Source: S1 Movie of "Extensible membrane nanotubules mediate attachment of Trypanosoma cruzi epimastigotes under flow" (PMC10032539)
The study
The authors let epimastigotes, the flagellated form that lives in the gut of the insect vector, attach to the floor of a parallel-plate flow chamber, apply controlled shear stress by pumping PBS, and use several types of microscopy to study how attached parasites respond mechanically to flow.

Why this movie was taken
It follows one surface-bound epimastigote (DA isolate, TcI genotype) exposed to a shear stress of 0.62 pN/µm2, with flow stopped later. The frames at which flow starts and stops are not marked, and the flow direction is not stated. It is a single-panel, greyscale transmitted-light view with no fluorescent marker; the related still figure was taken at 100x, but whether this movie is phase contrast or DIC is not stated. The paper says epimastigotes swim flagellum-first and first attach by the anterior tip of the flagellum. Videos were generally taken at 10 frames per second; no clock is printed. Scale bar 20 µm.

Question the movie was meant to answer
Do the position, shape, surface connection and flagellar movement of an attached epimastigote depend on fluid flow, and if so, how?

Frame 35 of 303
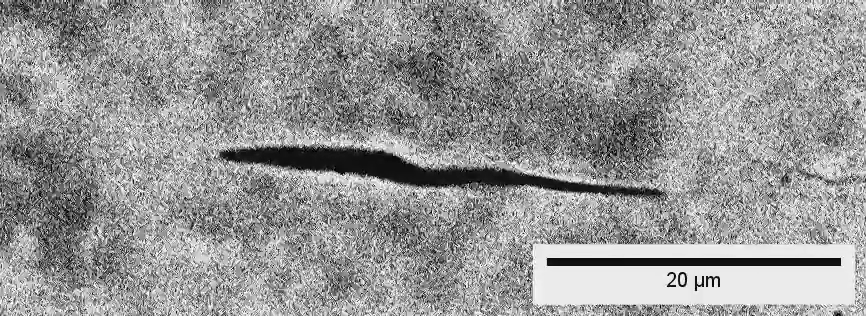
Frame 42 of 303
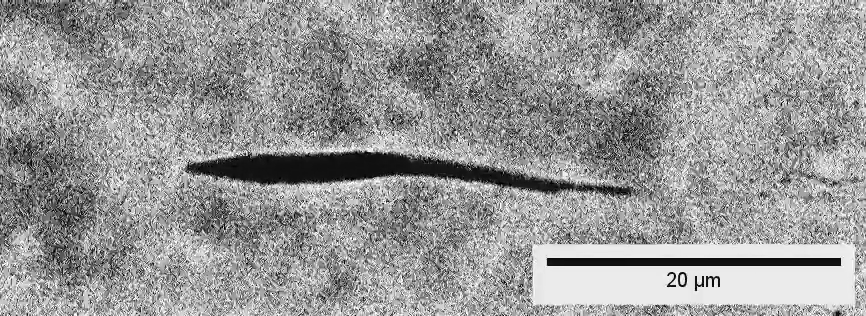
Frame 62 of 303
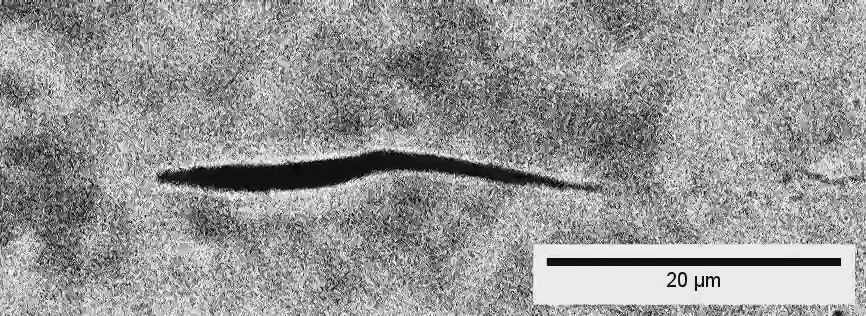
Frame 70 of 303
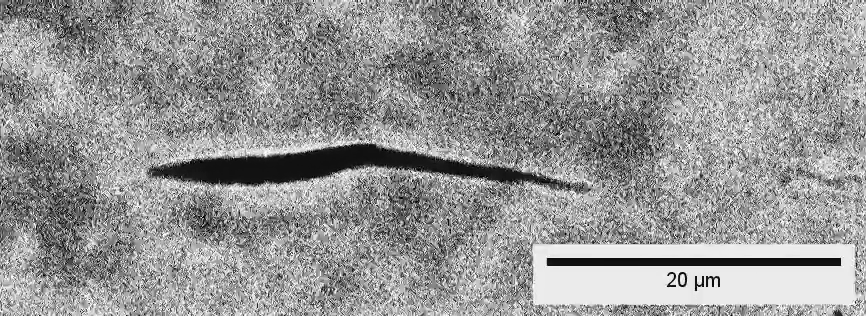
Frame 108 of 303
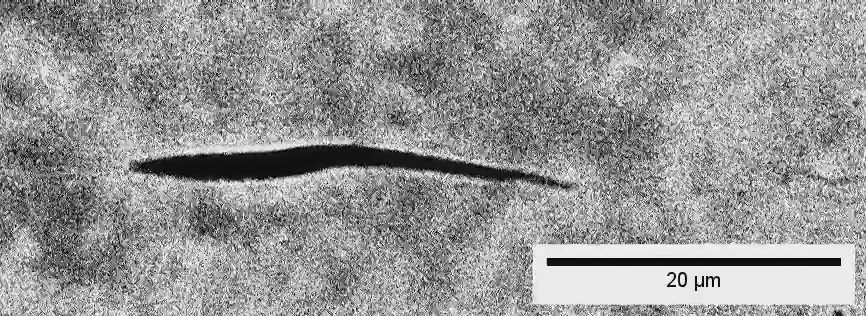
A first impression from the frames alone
A very thin, extensible filament at the flagellar tip lengthens while the cell retreats and shortens when it returns. Seen: a faint straight filament appears on the cell's axis only once the cell starts to slide posterior-first. Its visible part is about 22 µm long at frame 201 and about 14 µm at frame 303, when it joins the flagellar tip without an obvious gap. The cell keeps a length near 30 µm throughout, so the filament takes up the displacement and the body does not. Inference: this is an anterior tether, possibly a membrane tube drawn from the flagellar surface, that both extends and retracts. The background mentions attachment by the flagellar tip but no such structure. Membrane tethers are known from neutrophils under shear, but the composition of this one is unknown.

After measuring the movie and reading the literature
Parasite hangs on by an extending membrane thread
When fluid drags one attached Trypanosoma cruzi cell backwards, a very thin thread at the tip of its flagellum lengthens and then partly shortens as the cell moves back, which is already the published main result of the source paper.

In this movie one epimastigote is dragged backwards by flow, and a very thin straight line joins its flagellar tip to the floor. The finding was seen in one cell, with one extension and one partial return. It could not be tested here whether the line is membrane: there is no label and the flow steps are unmarked. That evidence is the authors' own.

What counts against the first reader's wording comes first. Recovery is only about one third: tip distance to the late end point peaks at 21.8 µm at frame 205 and is 14.6 µm at frame 303. The last part of the shortening happens with the posterior end stationary. The cell is about 30 µm end to end only when straight. The apparent anchor at x 808 is not the end of the line before about frame 196: it continues to the frame edge, so its true length is unknown.

The core holds. The line stands well above parallel null bands, static debris shows that focus did not change, and its length to the late end point grows with retreat and falls with the tip's advance. Among the other movies, S2 shows a line lengthening; S3 shows a cell that returns when flow stops, without a visible filament. A visible filament shortening was therefore not repeated in the movies opened.

The interpretation as a membrane tether is supported by the paper. Its text states it. Fig 1 shows this very cell with the tether marked, and says it did not return to its start. Membrane dye and electron microscopy are in Figs 3 and 2. Reversible length under shear is plotted for one cell, 12 cells and 5 cells over two cycles. Those averages return to near the start, unlike this cell.

Something smaller was not found in the text, Figs 1-7 or S1-S4 Figs. Two beads on the line keep a spacing of 46 px while the tip moves four times as far as the nearer bead, which suggests that new length is added near the cell. Near frames 190-198 a blob appears at the right edge, the distal line vanishes, the cell slips and the rest of the filament darkens. Loss of a second strand, a peeling anchor, or a particle with a flow change could each do this. It is one event; S2 showed no such beads. Neutrophil tethers already show release jumps and grape-like structures (PMC4928115), so it would be a new case of a known kind.

The finding as written is the paper's main result and scores low.

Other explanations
1. Filament already on the floor (debris, old trail). About 5% as a full account. For: line beyond x 808 clear by frames 27-33; weak signal in 11-26. Against: none in frames 1-10, and beads on it move with the cell. A slack or out-of-plane strand in frames 1-10 is not excluded.

2. Focus, contrast or compression artefact. Under 2%. Against: static debris unchanged while the filament darkens; signal well above null bands.

3. Protein fibre rather than membrane. About 3%. For: E. coli pili also extend and contract under flow (PMC3683016). Against: R18 and SEM in the source. Not testable in this movie.

4. For the late event only: loss of a second strand (about 50%), one strand whose far anchor peels and re-sticks near x 808 (about 35%), or an unrelated passing particle plus a flow change (about 15%). For the first: darkness nearly doubles, and the paper documents double tethers. For the second: the blob moves with the cell. Against the second: bead 1 is not followed through the slip. The deciding test, the view to the right of the frame, does not exist.

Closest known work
PMC10032539 (source, opened): the same cell, filament and interpretation, with membrane dye, SEM and shear steps. For the finding as written, nothing is left as new.

PMC4928115 (opened in passages): neutrophil tethers under shear; tether breaking gives a microjump, and grape-like structures sit on some tethers. Same: shear-drawn tethers, beads, slip on release. Differs: rolling leukocytes on P-selectin. Left as new: only the same kind of event in one T. cruzi cell, with bead spacing measured.

PMC3683016 (opened in passages): E. coli pili extend and contract under flow; protein, a few µm, shared senior author.

PMC4317544 (axon tethers): not available. PMC10195081 (Leishmania adhesion): listing only, not opened.

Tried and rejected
- Drift, repeated frames and focus change as the source of the line: rejected.
- Filament present before flow: no signal beyond x 808 in frames 1-10, weak in 11-26; not fully excluded.
- Tip by whole-frame threshold jumped on noise; replaced by the path tracker, which fails at frames 161, 173, 201 and 217-229 and mistracks frame 213.
- Bead tracker of a check lost bead 2; repeated with a continuity tracker.
- S3 body tracker caught captions; none of its numbers are used.
- Bead search in S2: none found.
- Tube thickening at lower tension as the cause of darkening: not separable from the distal release.

